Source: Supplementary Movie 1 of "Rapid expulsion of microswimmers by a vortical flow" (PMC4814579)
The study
The authors spin a magnetic microparticle in a suspension of motile Bacillus subtilis (strain 1085), track the positions and orientations of the cells, and compare them with a mathematical model of self-propelled rods in a rotating flow.

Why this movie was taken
It is the basic experiment, with one particle and a dilute suspension. A 10 µl drop hangs from a glass slide; a nickel particle of radius about 30 µm (the large black object) rests near the lowest point of the drop. Helmholtz coils produce a rotating magnetic field that spins the particle at 20 Hz; the recording includes a period of rotation and a period after it is stopped, but the switching times are not given. The bacteria are the small rods; no fluorescent marker is mentioned. Single greyscale panel, no printed clock or scale bar. Playback is sped up 10 times; the frame interval is not stated. Movie 2 is the same recording in real time; the file order and caption point to this being Movie 1.

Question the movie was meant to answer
Does rotation of the particle, or stopping it, affect where the surrounding bacteria are and how they are oriented, and if so how?

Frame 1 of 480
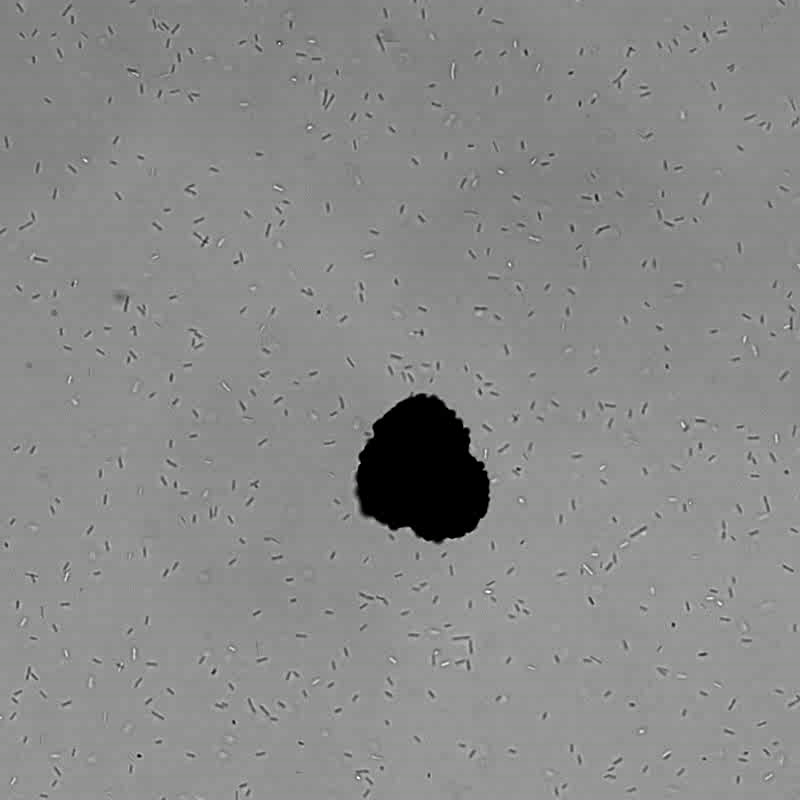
Bacillus subtilis cells swim here in a thin layer of fluid near the bottom of a hanging drop, around a nickel particle that acts as a stirrer. Each cell is a rod that, from other work, bundles its many rotating flagella behind it and pushes itself along at roughly ten to a few tens of µm/s, reorienting by tumbles and rotational noise. The flagella are not resolved here. Scaled against the particle's roughly 30 µm radius, most rods are about 5 µm long; a few longer ones are probably undivided pairs or short chains.

Spinning the particle should drag fluid around it, with the steepest shear near its surface. Shear rotates elongated bodies, so a swimmer's heading, and therefore where it goes, could be coupled to the flow. A passive rod would mostly just circulate. The experiment asks whether that coupling redistributes the cells.

At present the population looks dispersed and without common alignment: neighbouring rods point in many directions, and cells lie close to the particle on several sides, with no evident ring or cleared zone. Bright or blurred rods are probably cells at other depths. The particle's sharp outline fits a particle at rest, but a short exposure could also freeze rotation, so one frame cannot settle whether the flow is on.

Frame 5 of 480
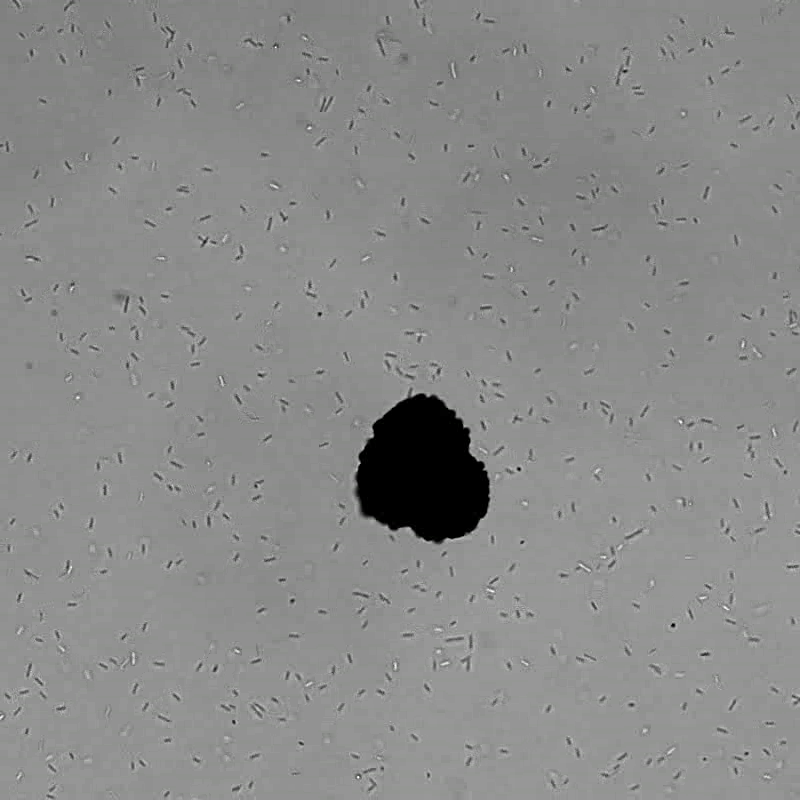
The cells are probably swimming in nearly still fluid, so this interval serves as a baseline before any effect of stirring. The particle keeps the same orientation throughout. Sampling in step with its rotation could also produce that, but at 20 Hz its surface would move at almost 4 mm/s and sweep nearby cells around it. Instead, neighbouring rods close to it stay recognisable, shift by roughly a body length or less, and do so in different directions. That weakens the possibility raised earlier that a short exposure was freezing a spinning particle.

The small, uncoordinated shifts fit independent swimming plus rotational noise. A few rods and clusters barely move; these may be weakly motile or stuck, but the interval is too short to tell. One rod ends up against the particle's edge, probably having swum there, so cells can still reach its surface. The population has no evident ring, depletion or shared orientation.

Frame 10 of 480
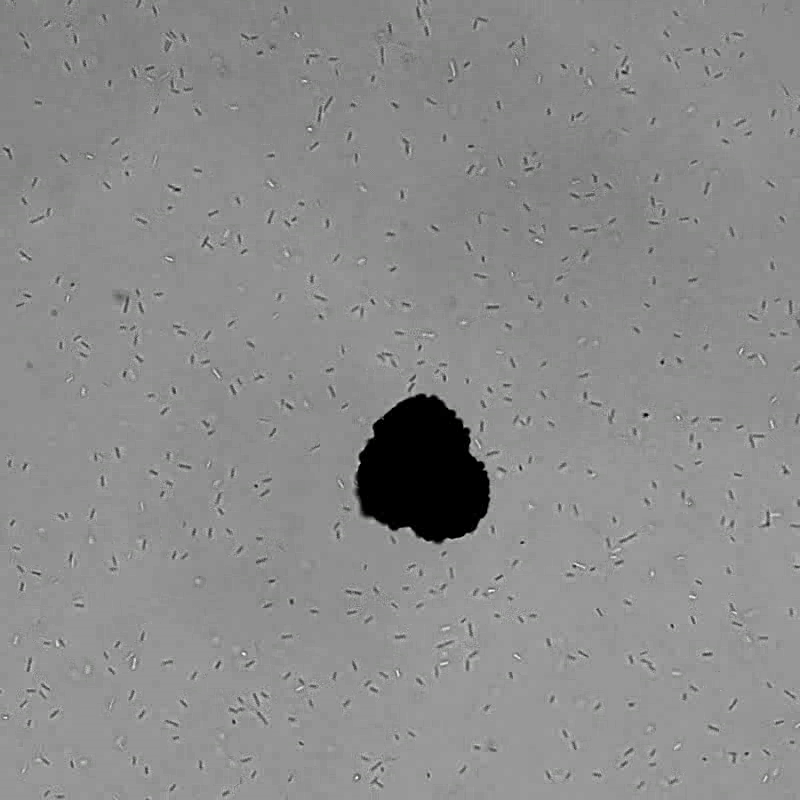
The cells are swimming independently in nearly still fluid, so the baseline continues. Many rods move a little under a body length, roughly 4 µm, along their own long axes: crosswise rods shift crosswise, upright ones up or down, and oblique ones obliquely, with neighbours often going opposite ways. Brownian motion or a shared current would not tie displacement to each cell's heading, so this points to flagellar propulsion. Without the frame interval, that distance gives no swimming speed.

The particle keeps its orientation, and rods beside it can be followed from frame to frame without circling. A pale rod now sits in the notch of its flank, so cells still occupy fluid close to the surface. A dark dot nearby lengthens into a short rod, probably a cell tilting from end-on into the focal plane; headings are therefore not strictly two-dimensional. A few rods still hold position and may be stuck or non-motile. No ring, depletion or common alignment has developed.

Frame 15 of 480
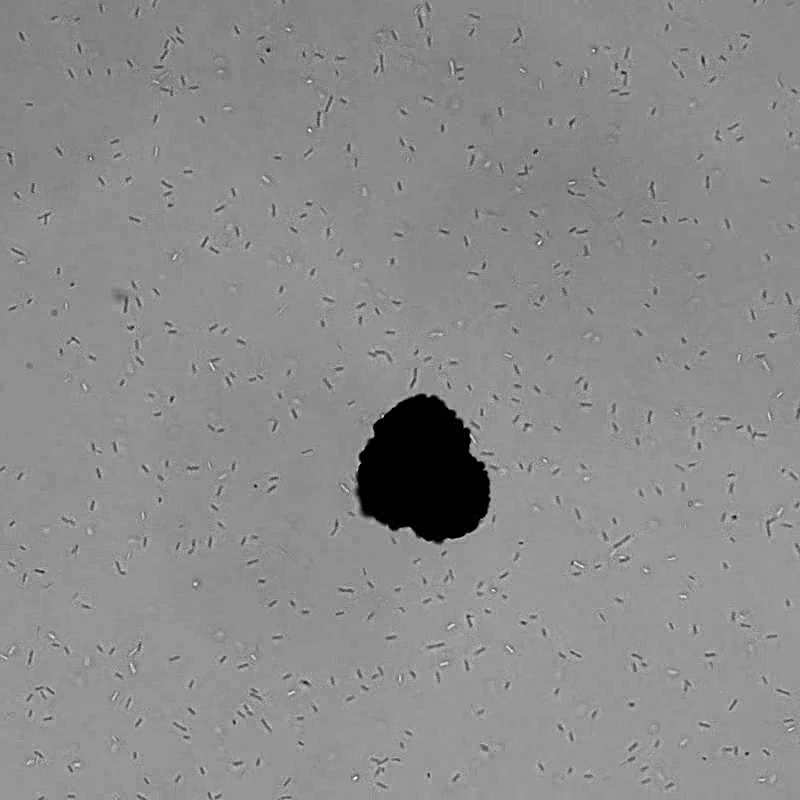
The cells are still swimming independently in nearly still fluid, with no sign yet that the particle is driving them. It keeps its orientation, and rods beside its flank are not carried round: the pale one in the notch advances about 3 µm toward the particle's surface, no faster than cells swimming freely elsewhere. Displacements remain about a body length or less, in mixed directions.

The clearest changes are rotations out of the plane. To the particle's side, two compact dark dots progressively lengthen into rods while barely moving, and farther out another cell appears as a compact dot. This supports the earlier reading that such dots are cells seen nearly end-on, rather than debris or spores. Rotational diffusion, tumbling or swimming through depth could cause the tilting; these frames cannot separate them.

The layer is therefore deep enough for cells to pitch, so a missing rod image need not mean that a cell has left. Rods remain close to the particle on several sides, without a ring, cleared zone or common alignment.

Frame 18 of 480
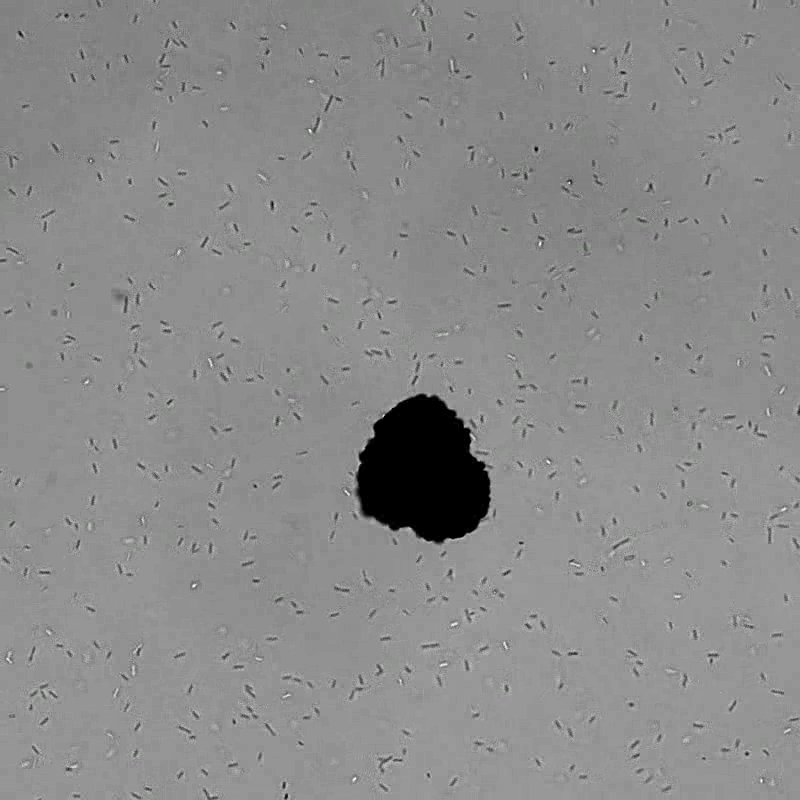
The particle is still not driving the cells, and the baseline of independent swimming continues. Stirring would carry the cells nearest the particle fastest, yet these move no faster than cells in the open: the pale rod in the notch creeps only about 1 µm along the surface, and another against the opposite flank shifts by only a fraction of its length. Below the particle, neighbouring rods slide up to about 3 µm, some one way and some the other, mostly along their own axes. The similar advance per frame as in earlier intervals suggests steady propulsion. The notch cell has slowed as it meets the rim, probably because the wall obstructs it, but it has travelled in from open fluid, so swimmers do reach the surface.

Beneath the particle, one pale rod shrinks to a compact dot, gains a dark rim and then fades, probably pitching toward end-on and then leaving the focal plane. Cells thus tilt in both directions, as expected for individual reorientation in a layer of some depth. No ring, depletion or shared alignment has formed.

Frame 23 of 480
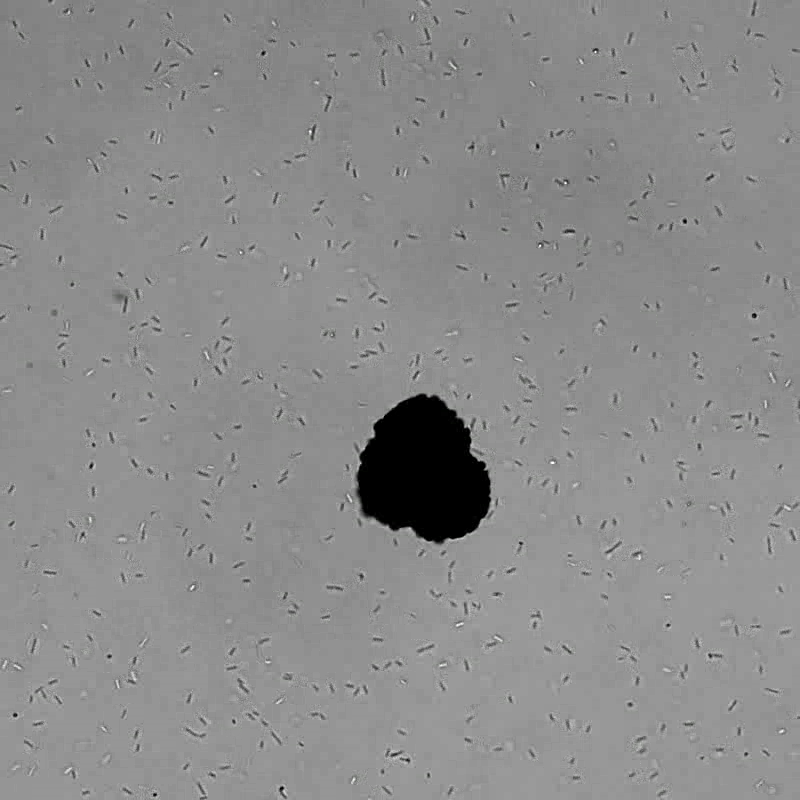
The cells are still swimming on their own in nearly still fluid. The particle keeps its orientation, and the rods against its flanks are not carried round. The pale rod in the notch does not stay there: it shortens to a bright tip and passes out of sight at the rim, probably by swimming under the particle's edge. Cells can therefore enter the fluid hidden by the particle while it is at rest.

What stands out elsewhere is turning without much travel. Below the particle, a pale rod swings in the plane by tens of degrees, back and forth from one frame to the next, while its centre stays within about a body length. Rotation by the particle's flow should turn cells in a consistent sense and carry them along, so this is probably a weakly motile or loosely attached cell. Nearby, another cell alternates between a pale rod, a compact dark dot and a short rod almost in place. If this is the rod I said had left focus, it was pitching rather than departing.

Several rods far apart also become dark dots, so the upending is not organised around the particle. No ring, depletion or shared alignment has formed.

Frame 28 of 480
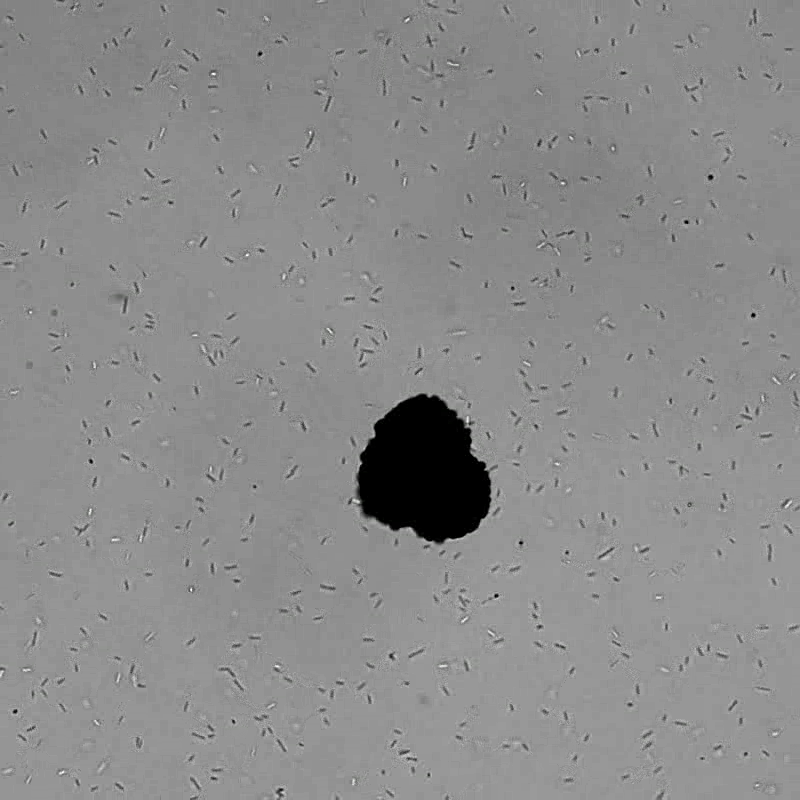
The cells are still swimming independently in nearly still fluid, and stirring has not begun: the particle keeps its orientation and the rods along its flanks are not swept around it. The long rod beside and below it, probably an undivided pair, glides obliquely along its own axis by about 4 µm, at a fairly even pace. Flagellated chains can thus keep swimming while their cells remain joined.

Standing on end can last longer than brief pitching would suggest. One far-off rod upends into a dark dot almost in place, while a few other dots hold their positions throughout. These may be cells pressed or tethered by one pole against an interface, although debris is possible for the most persistent ones. Nearer the particle, a dark-tipped rod separates into two cells, so that tip was probably an overlap rather than a division.

No ring, depletion or shared alignment has formed.

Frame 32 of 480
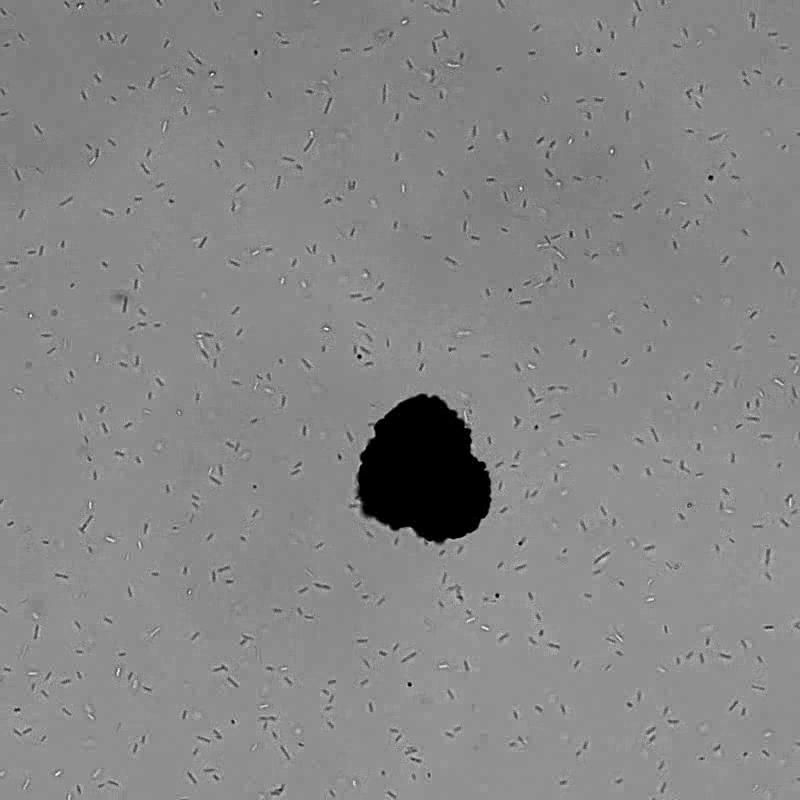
The cells are still swimming independently in nearly still fluid, with no sign of stirring, and the particle keeps its orientation. Its rim remains open to traffic: a dark rod pointing into the notch slides in until it is hidden, while a pale rod farther along the same flank glides about 2 µm along the surface. Below the particle, two pale rods close on each other, each advancing roughly 2–3 µm in opposite directions at a fairly even pace. A shared current could not drive neighbours toward each other like this; self-propulsion along separate headings can. The long pair also keeps gliding along its axis.

Upended cells are often unsteady. Below the particle, one cell switches between dark dot and short rod almost in place, while another beside the flank becomes a dot and holds it for several frames. Farther out, a conspicuous dot has tipped into a rod at nearly the same spot, so that one was a cell. Such rocking fits a cell loosely held at one pole or swimming against an interface, though these images show no attachment. No ring, depletion or shared alignment has formed.

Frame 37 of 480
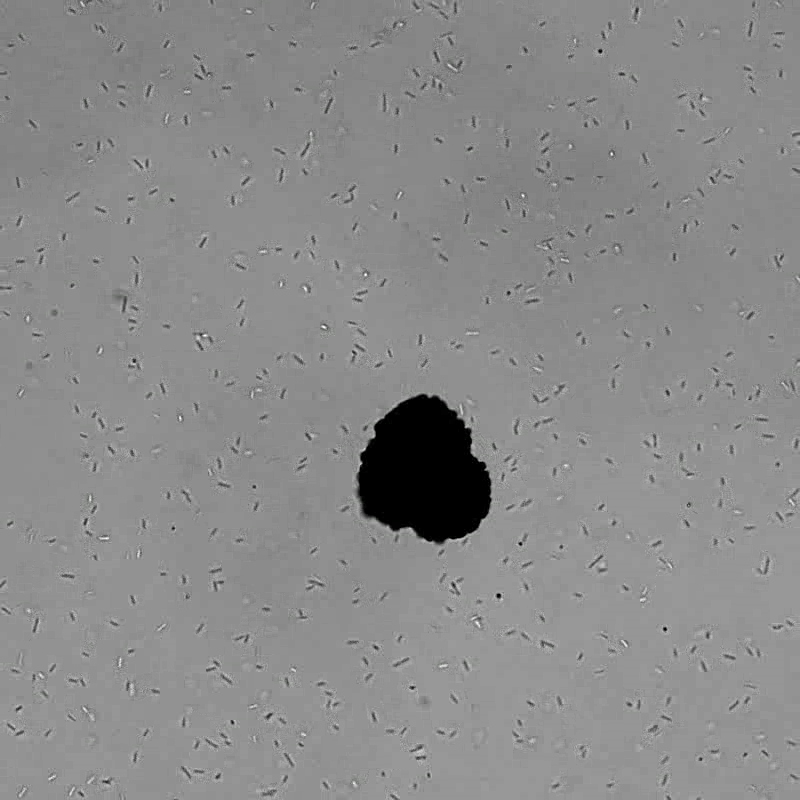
The cells are still swimming independently in nearly still fluid, with no sign that stirring has begun. The particle keeps its orientation, and cells beside the same flank move differently: a pale rod slides roughly 3–4 µm along the surface, while a dark rod farther out advances about 5 µm obliquely toward the particle, in roughly the opposite direction. The pale rod is probably the one that went out of sight at the notch, emerging farther along the rim; if so, cells can pass under the edge and leave again while the particle is still.

Below the particle, the two pale rods that were converging now overlap at an angle. They could be colliding, or passing at slightly different depths; a change of heading afterwards would favour contact. Farther off, one rod upends abruptly into a dark dot and stays there, while another long-held dot begins to lengthen, confirming that it too is a cell. Tipping therefore goes both ways at separate sites, as expected for individual reorientation. No ring, depletion or shared alignment has formed.

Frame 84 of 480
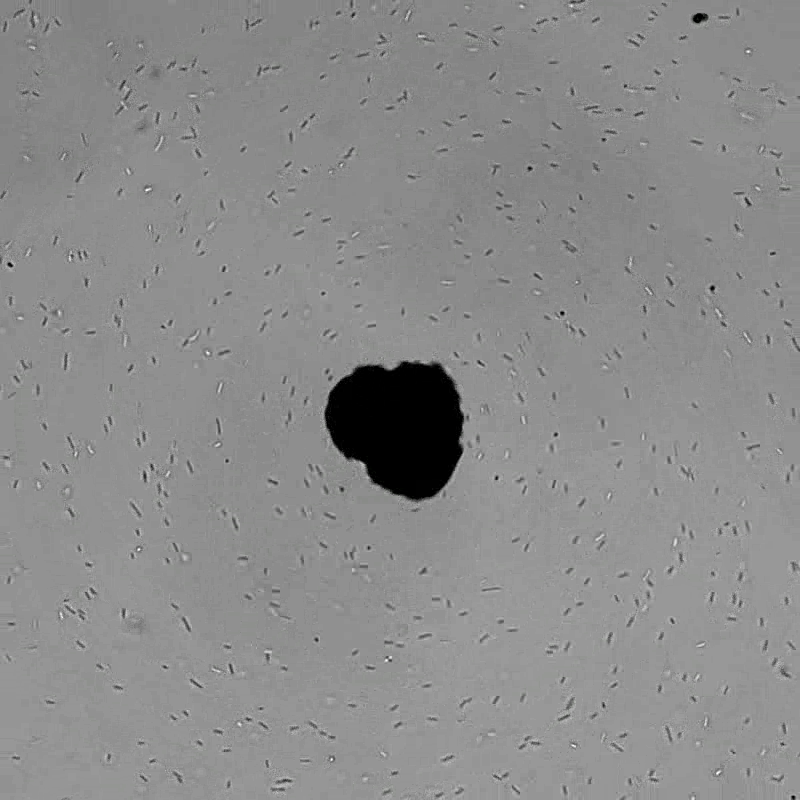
The particle is now stirring: its notched outline changes orientation between frames, and the surrounding fluid carries the cells in one shared counterclockwise circulation. About 60–80 µm from the particle's centre, cells travel roughly 14–19 µm per frame, closer in about 25–35 µm, and near 150 µm only about 5 µm. Drift thus outpaces the few-micrometre swimming steps of the baseline and weakens steeply with distance, as a sheared vortex should. The spinning particle also wanders more than 20 µm from its resting place and takes the centre of the vortex with it.

Headings have become organised too. Alignment appears within a few frames of the start around frame 50, first beside the particle where shear is steepest, and then spreads outward. By now, about three quarters of the rods within 140 µm lie within 30° of the circulation, against one third before. Shear probably causes this, because an elongated body in shear turns slowly while aligned with the flow and quickly while crossing it. Non-motile rods would align as well, so this does not yet show a role for swimming.

Cells still occupy fluid near the particle, with no convincing ring or cleared zone.

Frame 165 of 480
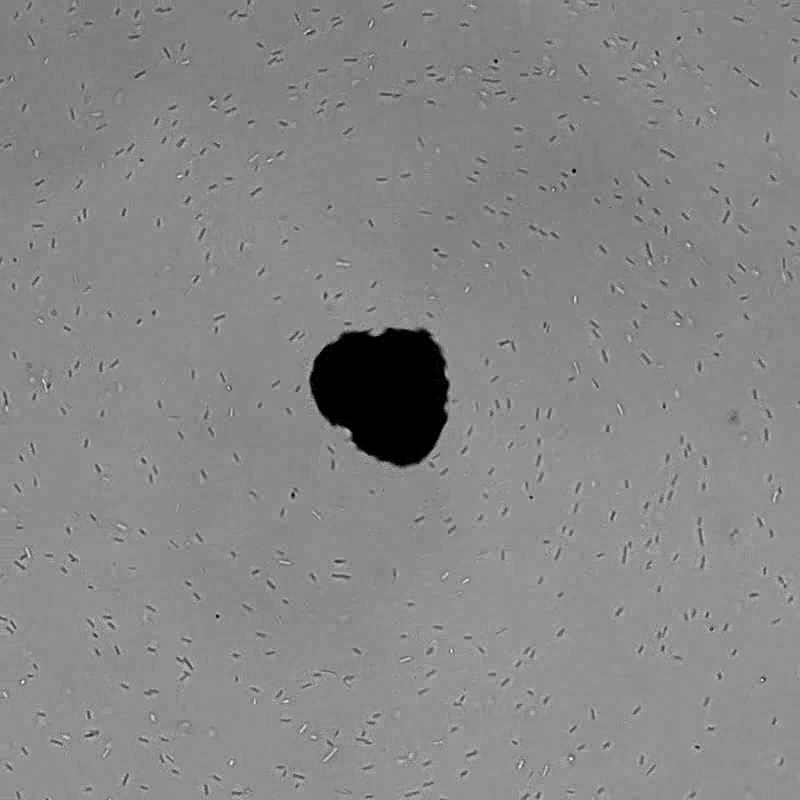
The vortex has reached a roughly steady state, with the fluid still carrying cells counterclockwise at about the same speed. One compact dot about 80 µm from the particle's centre travels roughly 15 µm per frame, and another at about 135 µm only 6–7 µm, so strong shear persists. Rods still lie mostly along the circulation, far out as well as near. Since rotational noise would scramble their headings, shear is probably realigning them continually.

The cells within about a particle radius of the surface now look somewhat sparser, mainly along the upper and outer flanks. The thinning is patchy: a loose file of rods sweeps up from below the particle and fills one flank within a few frames. Some rods also remain against the surface. If the loss is real, swimmers turned by shear may be leaving the inner vortex; loss in depth or secondary flow could look similar. No sharply bounded clearing or outer ring is established.

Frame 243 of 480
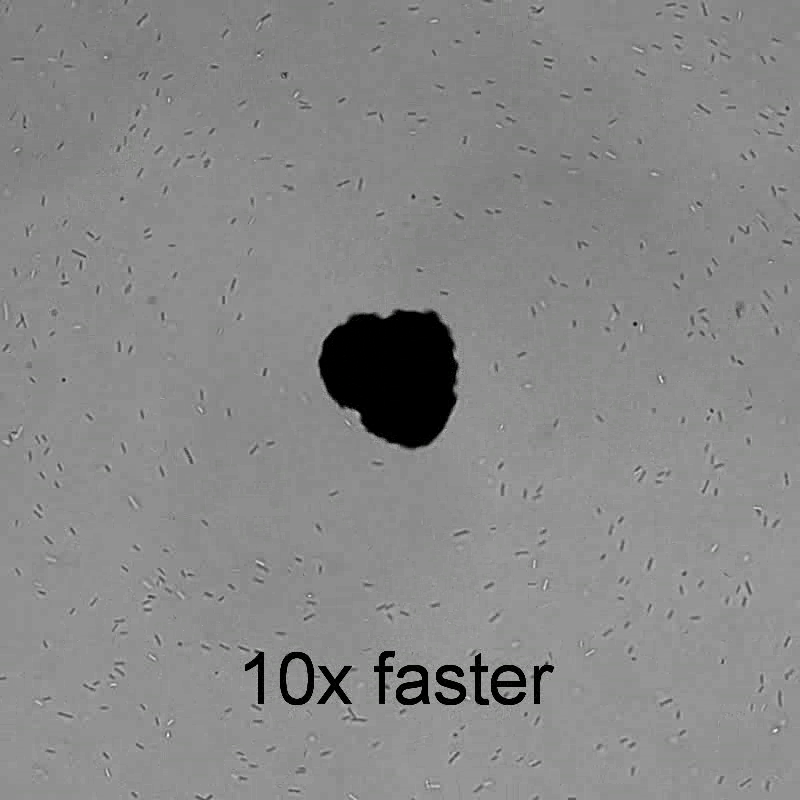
Swimmers are being expelled from the inner vortex, so the thinning I called tentative now looks like a real depletion around the spinning particle. Only scattered rods remain within about 75 µm of the particle's centre, where they had been more numerous. The sparse zone persists as the particle turns and extends around most of it, while cells stay common farther out. Its edge is gradual, and no dense outer ring is established. Pale material recurs in the particle's notch and could be a cell attached to it.

Most rods still lie roughly along the circulation, though alignment is looser far out. Shear probably keeps setting their headings while propulsion carries them across the curved streamlines, giving a net outward drift. Bacteria are too small for centrifuging to explain this, but secondary flow or movement out of focus could contribute; rods in focus also look somewhat fewer overall. Playback is now marked tenfold faster, so travel per frame cannot be compared with earlier intervals.

